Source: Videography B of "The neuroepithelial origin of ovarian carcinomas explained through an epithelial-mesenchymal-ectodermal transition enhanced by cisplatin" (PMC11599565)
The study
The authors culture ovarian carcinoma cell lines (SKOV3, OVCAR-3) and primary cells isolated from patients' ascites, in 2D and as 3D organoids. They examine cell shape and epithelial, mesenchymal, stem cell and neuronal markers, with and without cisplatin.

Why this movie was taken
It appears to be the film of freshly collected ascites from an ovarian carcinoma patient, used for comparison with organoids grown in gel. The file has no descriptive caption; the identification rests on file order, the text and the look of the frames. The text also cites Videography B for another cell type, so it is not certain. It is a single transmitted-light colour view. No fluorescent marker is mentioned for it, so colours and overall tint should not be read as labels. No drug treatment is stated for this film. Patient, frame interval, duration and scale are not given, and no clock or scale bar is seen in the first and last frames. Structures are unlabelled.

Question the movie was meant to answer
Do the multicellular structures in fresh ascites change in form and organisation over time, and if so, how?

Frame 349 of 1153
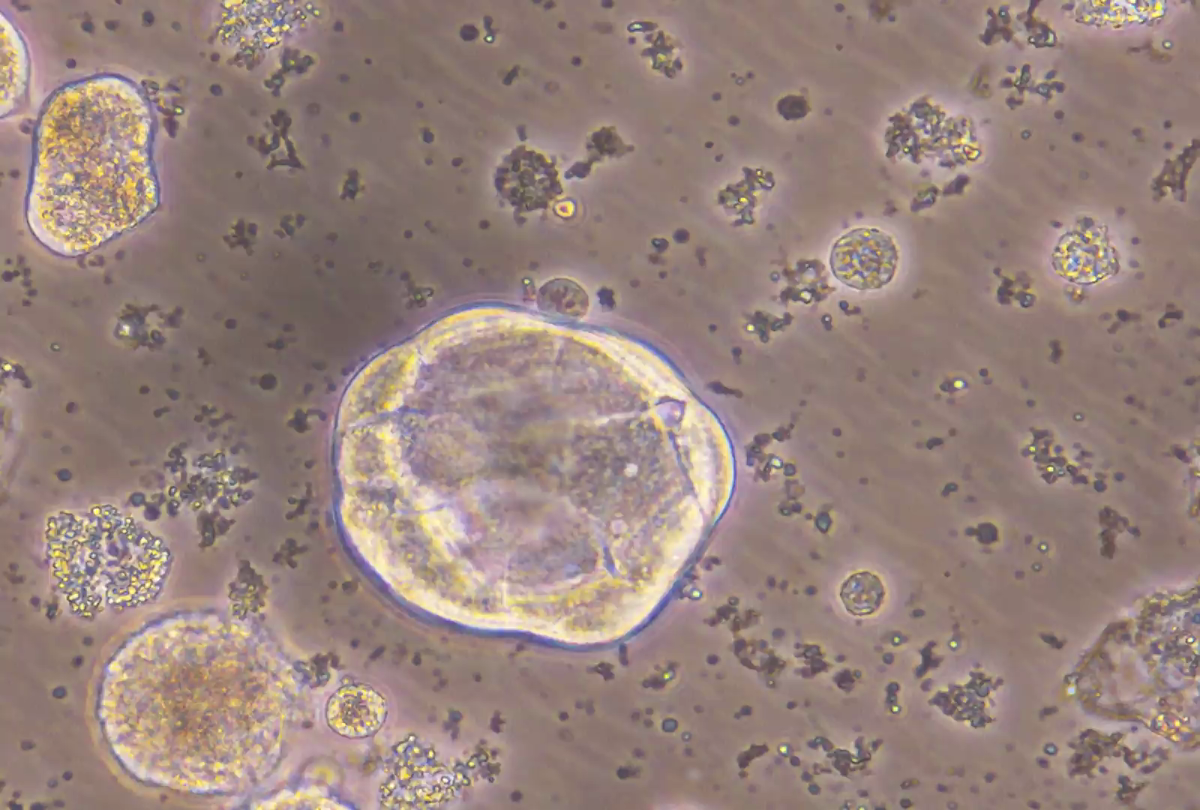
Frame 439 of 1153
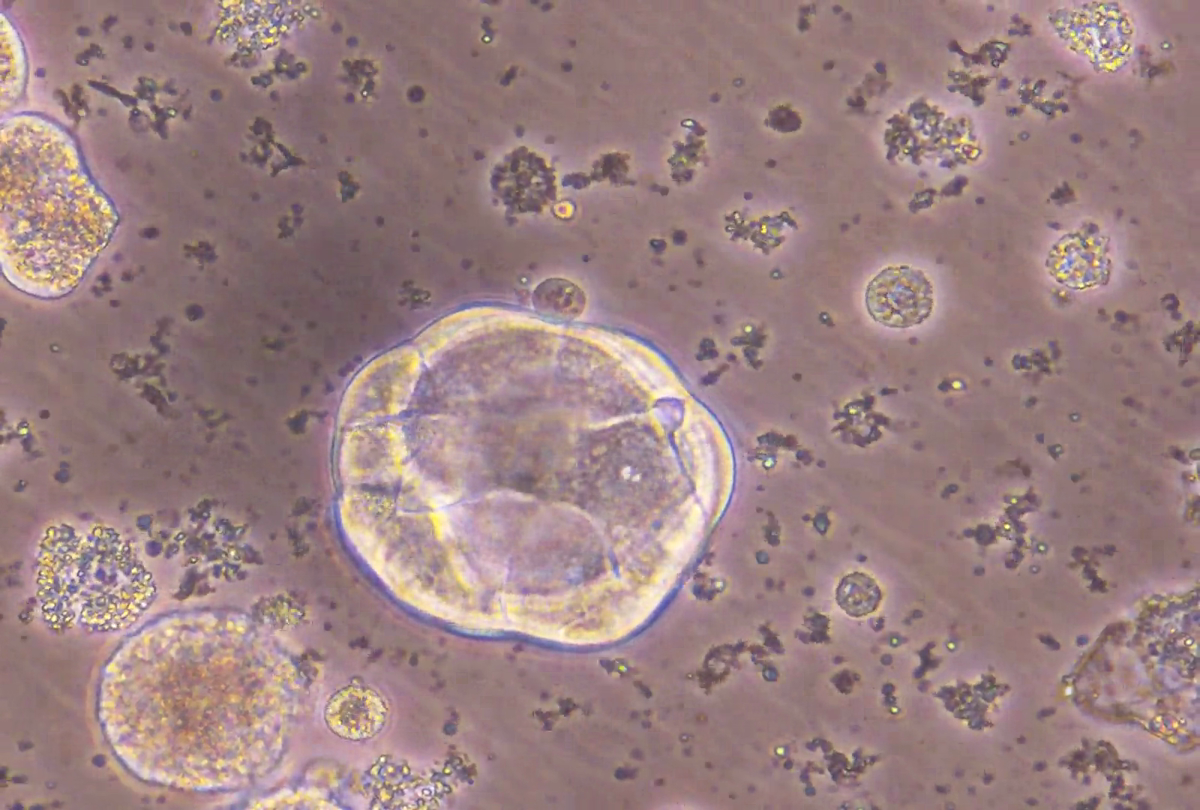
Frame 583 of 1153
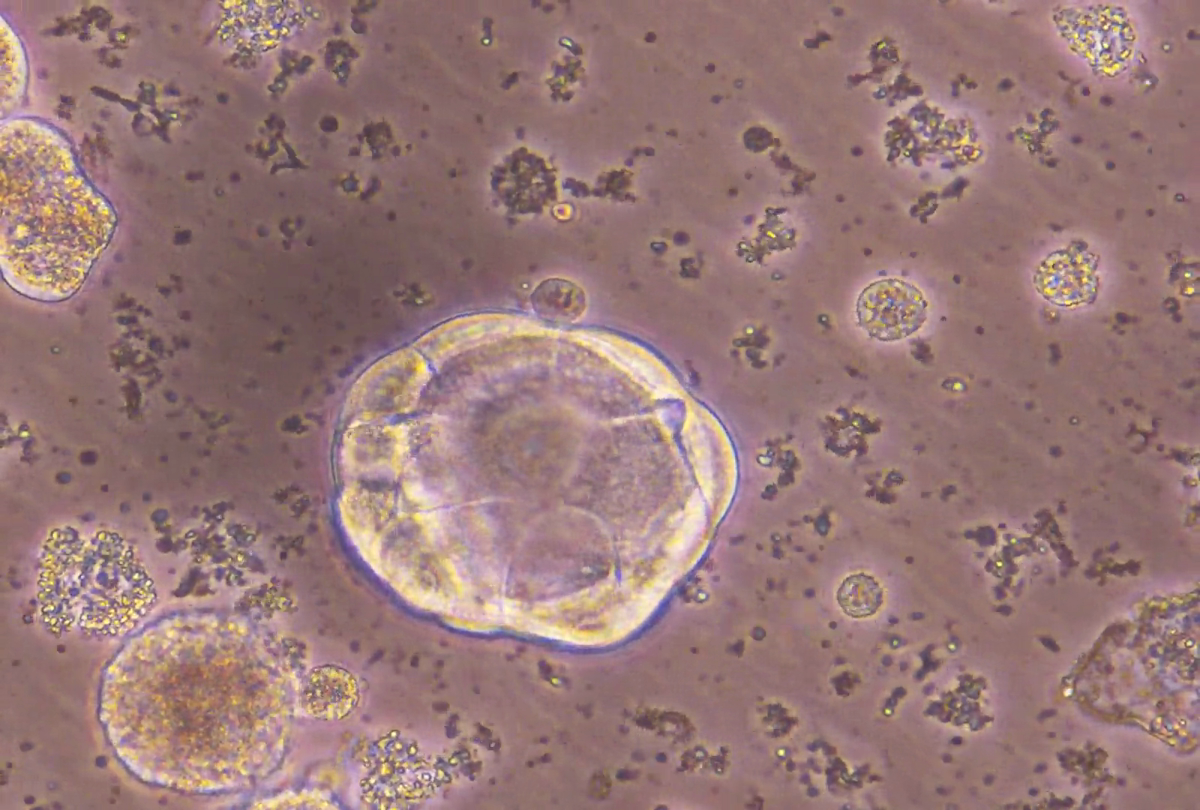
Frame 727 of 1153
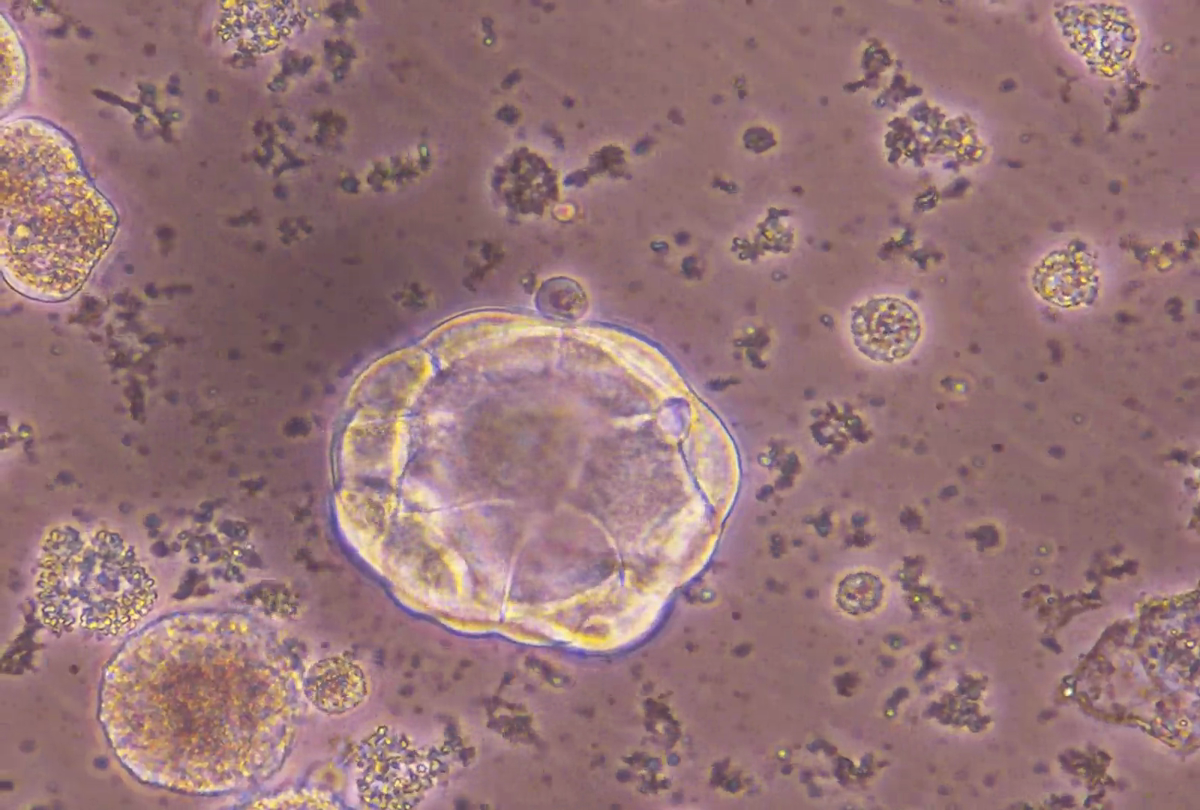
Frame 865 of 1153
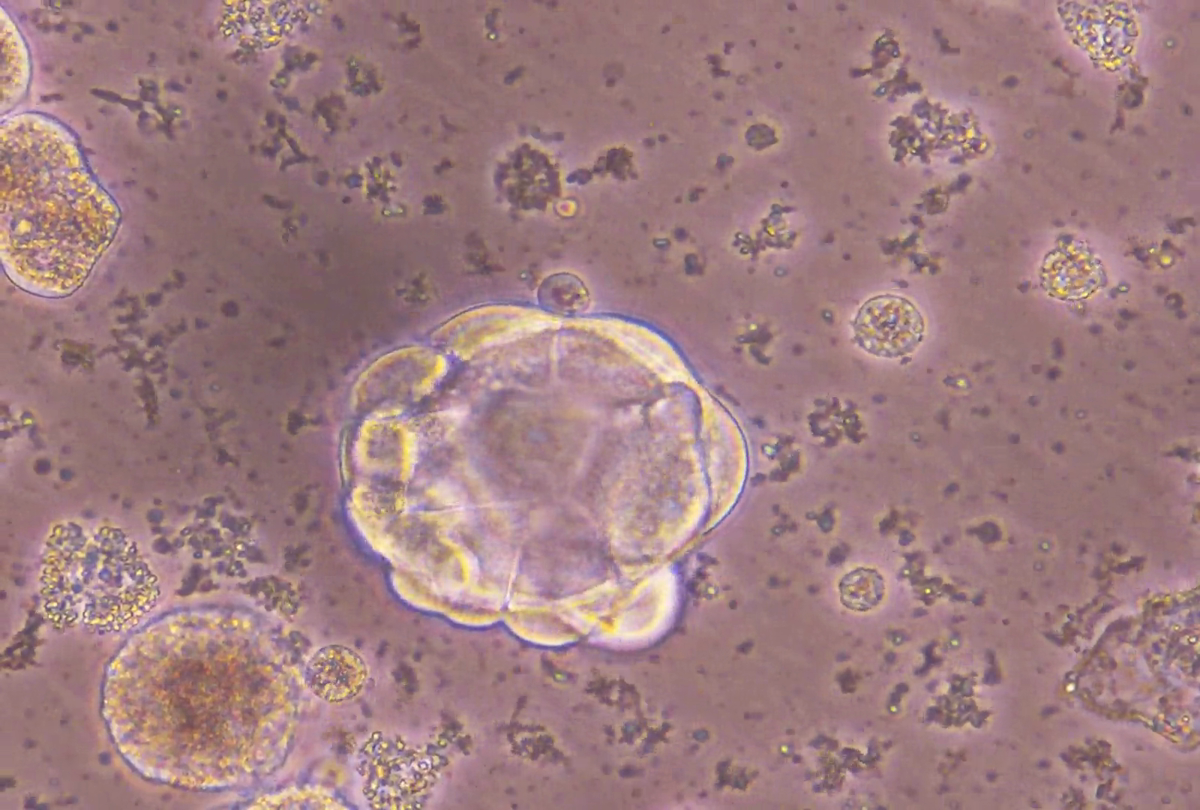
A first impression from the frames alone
The cell that later pulls away is flanked by two long-lived open junction corners, marking the failure site early. Seen: after the focus change at 349, a pale triangular space sits at one corner of the granular cell, and a short dark wedge sits at its other end, at the foot of the low arch. A thick dark line joins the pocket to the wall along the curved outer cell. These features last for hundreds of frames. The same cell then gathers up (856-922), separates and becomes knobbly (931-967). The dome, the beaded cell and the fading outer cell are all direct neighbours. Established: corners where three cells meet are mechanically weak, leak-prone points in epithelia. Inference: incompletely sealed corners may have set where the wall failed. The notes treat the pocket alone; the second wedge and the clustering of all breakdown events around this cell are additional.

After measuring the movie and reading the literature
Visible gaps did not reliably mark cyst failure
In one hollow tumour-cell cyst from ascites, a pale pocket and a dark wedge flank a cell that later pulls away, but three of six measured gaps lie elsewhere in the wall and at least two of those also widened, so this single film does not show that gaps predict where the wall gives way.

Three tests the claim needs could not be run: a second collapsing cyst (0 of 4 other movies has one), a label showing that a corner is open, and 3D imaging. What follows concerns one cyst.

The movie shows a hollow ascites cyst becoming a solid, lobed cluster. The first reader proposed that a pocket and a wedge flanking one granular cell marked in advance where the wall would fail.

The marks are real. The pocket, the line running from it along the side-wall cell, and the arch-foot wedge are clear from 349 and persist, with a new exposure about every sixth frame. The granular cell gathers up at about 811-847 and later becomes knobbly.

They are not special to that cell. With local tracking, 3 of 6 measured gaps lie elsewhere, at the left and upper left, and are at least as wide as the wedge; random face lines give much lower contrast. Two of these three widened at 841-901, from about 7 to 14 px and 9 to 13 px. The third, a faint bar, did not. So gaps open in several places, and this film gives no clean example of a strong gap that stayed shut. The pocket meanwhile narrowed from 27 to 17 px by about 720 and was filled by a rounded lobe.

Timing argues against a purely local start, but less strongly than I first measured. After removing stage drift, the left edge retreats from 817, while the granular cell is gathering, and the lower right follows at 859; the other five rays follow at 871-949. Only one of seven rays precedes the lower right, and movement of the whole cyst could contribute.

One fact favours the first reader: both clearly beaded cells, the dome and the fading cell are on the right or lower right, and left cells show no obvious blebs to the end. Yet the outer beaded cell surfaces at neither mark, but in a thin strip roughly 138 px from the pocket and 74 px from the wedge. The pocket's line ends nearby, which leaves a weak possibility that this cleft steered shedding.

I infer ordinary intercellular spaces in a wall whose cells round up over much of its rim, with added local damage at the lower right. Leakage, cause and whether the pocket is extracellular are untested.

The paper says only that cystic forms become solid clusters; the figures opened do not show this cyst. Ascites spheroids with changing lumens are known, as is corner weakness in labelled epithelia. A predictive marker is not supported.

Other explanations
1. Open corners around the granular cell set the failure site (first reader). FOR: 2 of 2 clearly beaded cells and the dome border this region; the pocket's line ends near where the beaded cell appears. AGAINST: 3 of 6 gaps elsewhere, 2 of which also open; pocket narrows; exit lies away from both marks. About 0.12.
2. A contracting or dying cell drives local breakdown and the gaps are incidental. FOR: granular and outer cells bleb at 919-967; thin outer strip lost between 871 and 901. AGAINST: left edge retreats by 817-829, before visible blebs; no death marker. About 0.2.
3. Pocket or wedge are vacuoles, folds or focus effects. FOR: pocket appearance changes with focus; one plane; colour fringes inflate violet width, and the dark-dip widths of the side-wall line were unstable (6 to 25 px). AGAINST: persistence, continuity with cell borders, later real widening beside the side-wall cell. About 0.08 as the whole account.

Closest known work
Nearest opened: PMC8358442 (passages): lumen-bearing 'blastuloid' spheroids from patient ascites and OVCAR3, with lumens fluctuating in time-lapse and lost after collagenase IV. Same: hollow ascites structure losing its lumen. Differs: no corner gaps or failure site in the passages read, and no stated enzyme here.
PMC11888364 (passages): Fimbrin loss raises E-cadherin gaps to 21% of 3-cell and 35% of 4-cell junctions. Same: corners can be weak. Differs: labelled fly embryo.
PMC5241865 (passages): EpCAM loss concentrates contractility at tricellular contacts, with adhesion fractures. Differs: Caco2 and intestinal biopsy.
PMC10656516 and PMC6679224 (abstracts only): hydraulic microlumens; LSR/tricellulin in cancer.
Left as new: only an untested association between two marks and one collapse.

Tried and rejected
Automatic outline segmentation lost the upper-left cell and late frames; its areas were discarded. Fixed-box pixel counts responded to tint: blank faces also gave several hundred violet pixels. The first widths had no drift correction and gave 25.9 px for the left horizontal cleft and 12.4 px for the late pocket; tracking gave 13.8 and 16.2, which replace them. The first edge onsets included stage drift of about 4 px up and 3 px right by 841-871; the claim that three rays retreat at 781-805 is withdrawn. Local tracking for the top-left wedge drifted 19 px by the end, so its last width is less certain. The late arch-wedge widening (10.2 px) counts for the first reader or for general opening alike. Searches for a published corner-gap predictor of cyst rupture found none, which does not prove absence.

